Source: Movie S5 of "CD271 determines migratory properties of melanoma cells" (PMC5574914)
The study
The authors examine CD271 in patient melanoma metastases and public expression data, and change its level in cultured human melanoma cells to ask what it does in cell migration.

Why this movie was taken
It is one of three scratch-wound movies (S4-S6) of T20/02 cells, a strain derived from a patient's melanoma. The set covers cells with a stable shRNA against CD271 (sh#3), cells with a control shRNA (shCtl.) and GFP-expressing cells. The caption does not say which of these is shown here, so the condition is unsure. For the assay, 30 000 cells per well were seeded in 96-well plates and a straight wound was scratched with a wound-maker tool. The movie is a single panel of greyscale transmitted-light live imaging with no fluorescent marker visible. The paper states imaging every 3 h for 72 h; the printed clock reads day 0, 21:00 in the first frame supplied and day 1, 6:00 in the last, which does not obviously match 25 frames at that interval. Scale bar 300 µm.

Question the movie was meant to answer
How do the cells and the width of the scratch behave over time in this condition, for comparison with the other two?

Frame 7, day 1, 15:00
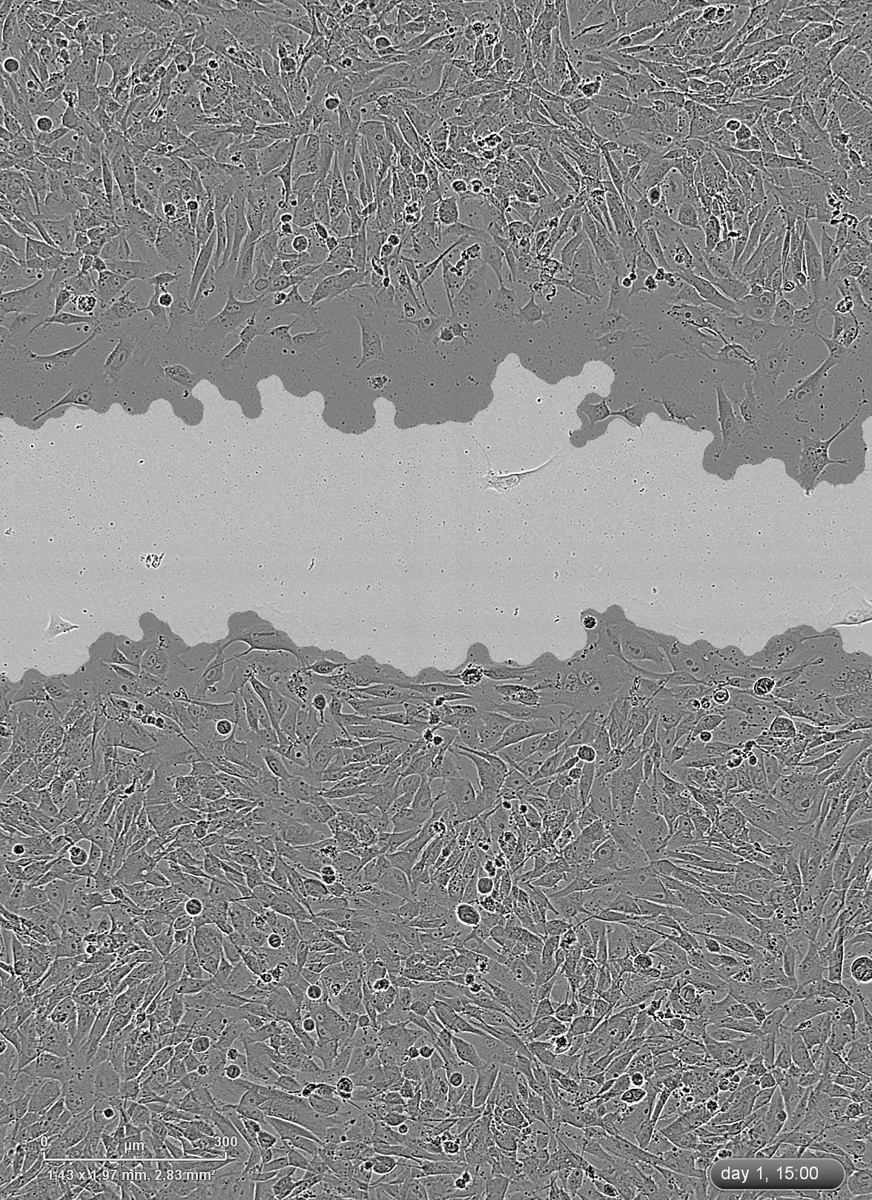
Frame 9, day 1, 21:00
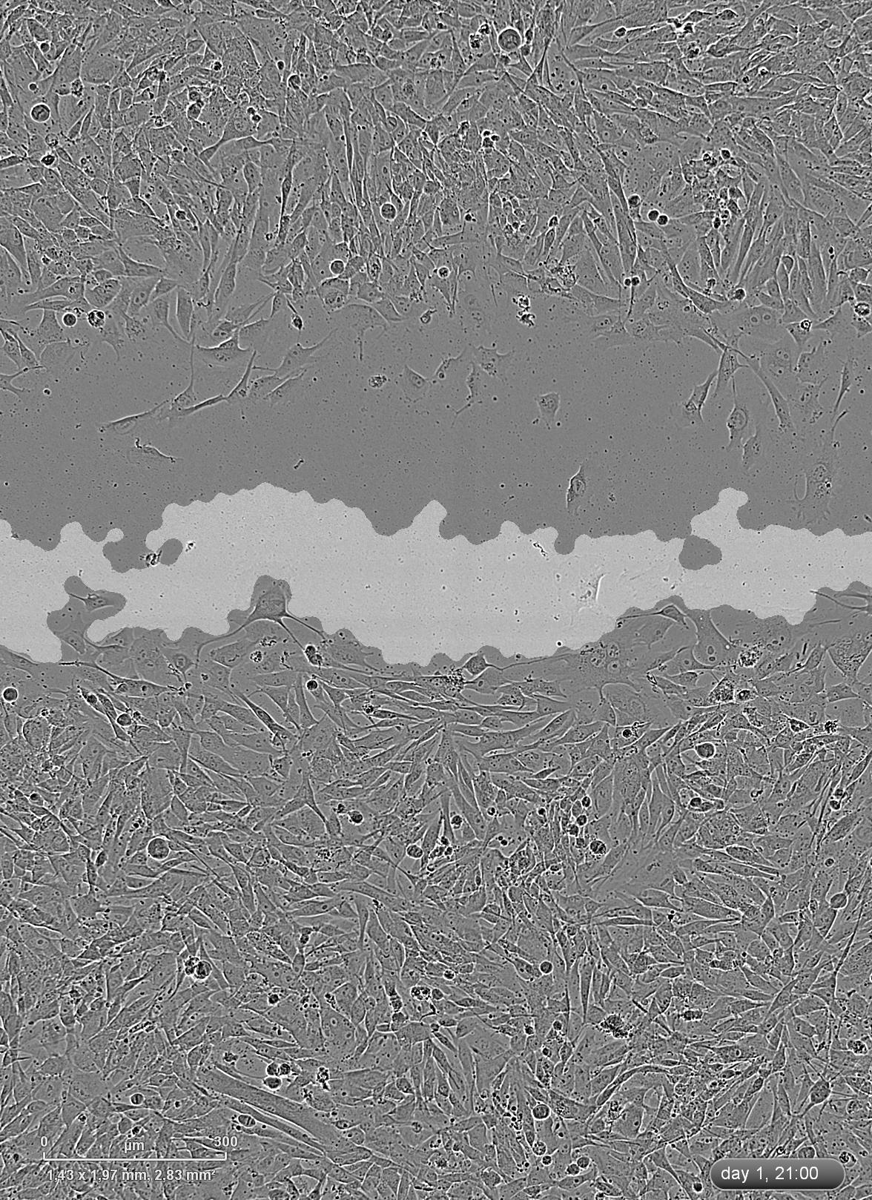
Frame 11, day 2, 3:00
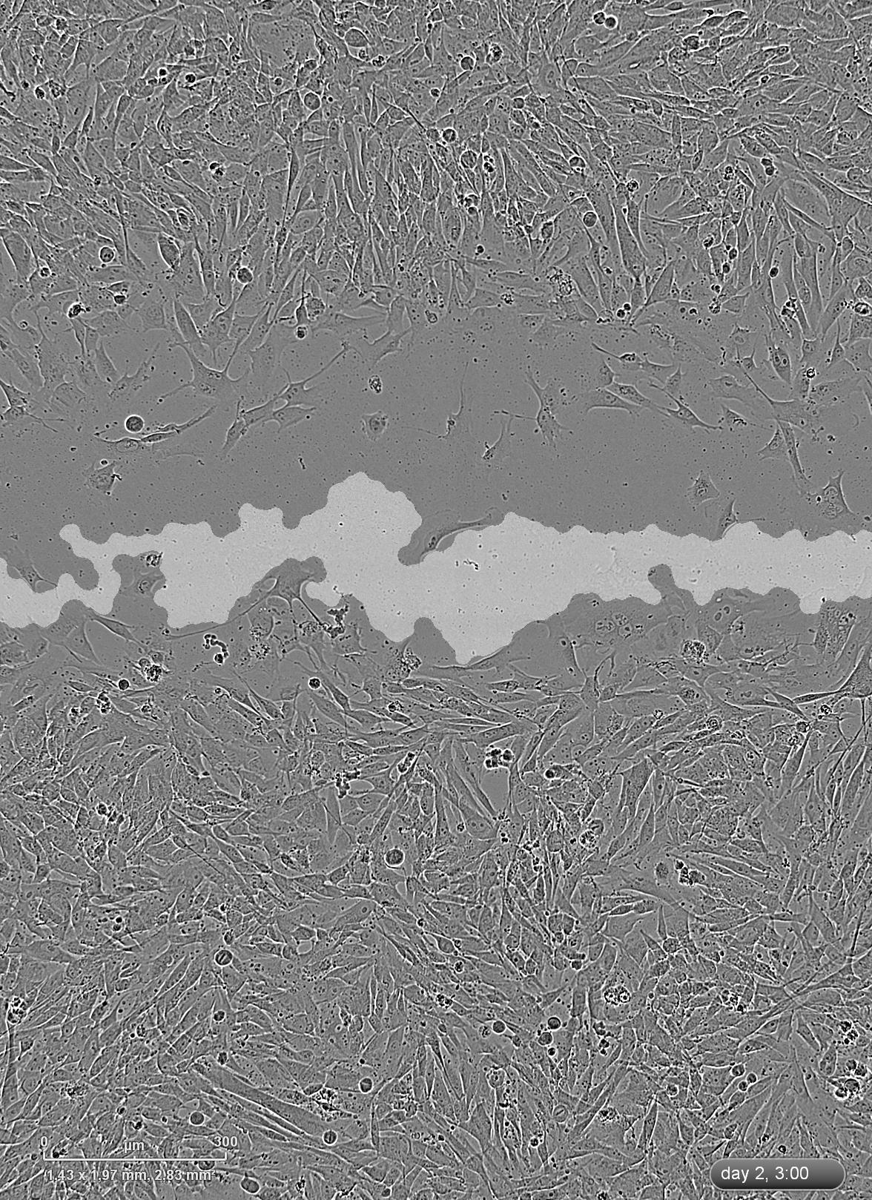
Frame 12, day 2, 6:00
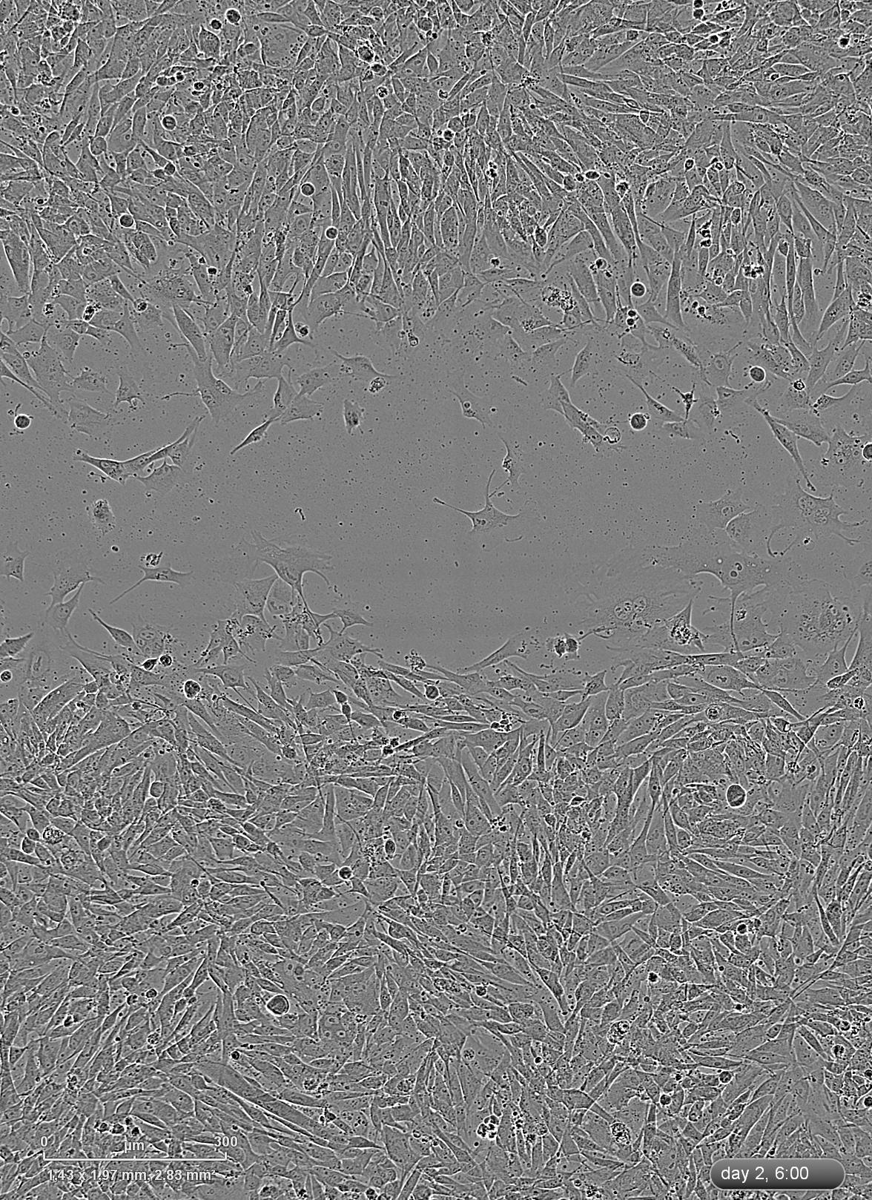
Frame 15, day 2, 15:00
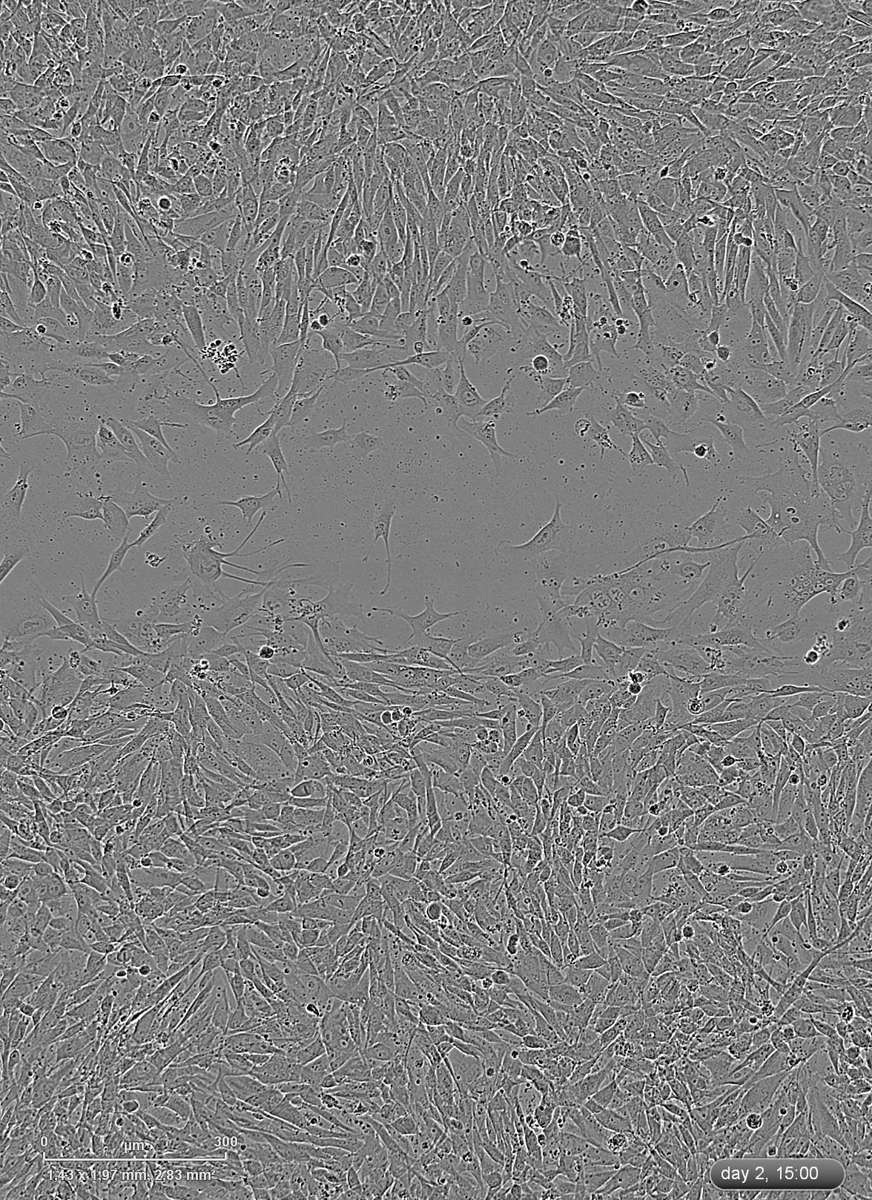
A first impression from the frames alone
The two margins take opposite alignments: upper cells point into the gap, lower-edge cells lie along it. Seen: from about frame 5 the upper layer becomes a field of spindle cells nearly perpendicular to the wound, increasingly so, while cells at the lower edge form a tangential band, clearest around frames 6-14. More scouts leave the upper side, and the lower margin stays compact. Established: elongated cells in culture align like a nematic, and boundaries or substrate grooves can set their direction. Inference: a tangential band could hold back entry and perpendicular order could feed scouts out. Causes could include different initial density, different scratch damage to the two sides, or chance in one well.

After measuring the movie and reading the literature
Two sides of a scratch align cells oppositely
In one of three scratched wells of melanoma cells, the layer behind one edge turned to point into the gap and sent out more scattered cells, while the other edge lay along the gap; whether the direction of the cells causes the difference in entry is untested.

The causal tests come first: no replicate well with opposite margins exists here, alignment was not imposed, and cohesion was not measured. What follows is one well of three.

Elongated cells line up with neighbours, and a free edge can bias them. In S5, matched by image to the shCtl. row of Fig 3B, neither side of the scratch has a bias at frames 1-2. Over frames 6-14 the upper layer points into the gap in 8 of 8 strips (mean order -0.18), while the lower edge lies along it in 6 of 8 (+0.11). Both margins exceed deep bands of the same layer. Synthetic stripes confirm the measure. The lower band is about 130 µm thick; the upper stream is broader and stays near the old edge. By frames 18-25 the contrast, measured from the moving edge, is no longer significant.

The upper side also sheds more cells: 46 against 18 detached object-frames over frames 5-10, from no excess at frame 1. Half-coverage fronts moved almost equally by frame 9 (79 and 76 px), but the dense line moved further above (68 against 53 px, and 100 against 65 by frame 13). So the side with perpendicular cells does enter more. Does order cause entry? Advance and shedding begin while order is weak, and early order does not predict later strip advance in any of four edges; nor does earlier advance predict later order. Eight strips per edge have little power. The direction of cause is open.

Opposite pairing is absent from S4, where both edges are tangential, and from S6, where late order is weak and scattered.

My preferred account is two known edge states, scattering and cohesive, side by side. Raggedness separates the upper S5 edge from the rest but does not grade the order. Debris ahead of the lower edge keeps a groove or residue possible, though cells over it are not consistently more aligned. Density was similar on the two sides, and flow toward the gap occurs on both.

A separate caution: in S5 the printed mask marks a large open area below the upper cells as closed at frame 9 and vanishes by frame 12 with the gap open; in S4 it fits the cells. In this pair the displayed closure difference is exaggerated.

The source text and figure read do not report orientation. Fibroblasts are known to take either boundary state, depending on contractility and adhesion. What remains new is the contrast across one scratch.

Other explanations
1. Order sets entry (first reader; ~12%). For: the perpendicular side has more scouts and a faster dense line, and the pooled correlation above. Against: scouts and advance begin while order is weak; early order does not predict later strip advance in any of 4 edges (rho -0.31, +0.02, -0.64, -0.18; p 0.46, 0.96, 0.09, 0.67). Eight strips have little power, three of four signs fit, so it is not refuted. Imposed alignment would test it.
2. Scratch groove or residue guides the lower cells (~20%). For: debris row parallel to the wound just ahead of the lower edge at f1 (y~684); tangential band stays at y 661-702. Against: debris columns (placed by eye) vs others 0.27/0.135, 0.14/0.20, 0.17/0.20, 0.32/0.26 at f6/9/12/14, inconsistent; S4 upper edge has a band with no debris row seen. Plastic could not be inspected.
3. Starting density (~7%). Coverage at f1 was 0.70 above and 0.75 below, so little help within S5; S4 was denser (0.97/0.93), so S5-S4 differences may be density.
4. Stretching flow alone. Motion toward the gap rises toward the edge above (-0.4 to 3.75 px/frame), but also below (-0.2 to -2.8) and at both S4 edges; it cannot alone give opposite signs. S5 flow is weakly measured: 3-8 usable of 12 pairs in most bands.
5. Artefact (<5%): edges masked, interior null near zero, debris static.
6. Chance decides which side takes which state: not excluded with one well.

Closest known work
Nearest: PMC8478414 (opened): confined fibroblasts lie circumferentially (3T3; REF 2c at 24 h) or radially (REF 2c at 48 h) at a boundary, depending on contractility and cell-cell adhesion. Same: one cell type can take either boundary state. Differs: closed patterns; there adhesion is needed for the radial state, which goes against a simple 'cohesive means tangential' rule.
PMC4799373 (opened): edge fibroblasts in 3D gaps migrate tangentially, distal ones radially. Differs: 3D, movement rather than shape, no side contrast.
PMC9794538 (opened): structure-tensor orientation toward a 3T3 scratch margin. Differs: the passages read give no contrast of two sides.
Abstracts only: PMC7244185 glioma streams; PMC10019763 nematic myoblast sheets; PMC3504005 topography guiding sheets.
Left as new: both states on the two facing edges of one melanoma scratch, from no initial bias, in 1 well.

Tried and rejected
Front positions from the printed overlay: wrong on the upper side in S5. Debris-column groove test: inconsistent. Strip correlation of order and advance, same-time and lead-lag: null in 4 of 4 edges. Raggedness as a graded predictor: fails. Band flow: a 7,3 px control was recovered exactly, but real S5 pairs decorrelate in 3 h. S6 edge-based depth bins: detected edges cross after about f15, so fixed bands were used, with large strip scatter. Duplicate frames: none. My first draft said the two dense edges moved equally; that holds only for half coverage and was narrowed after a check.

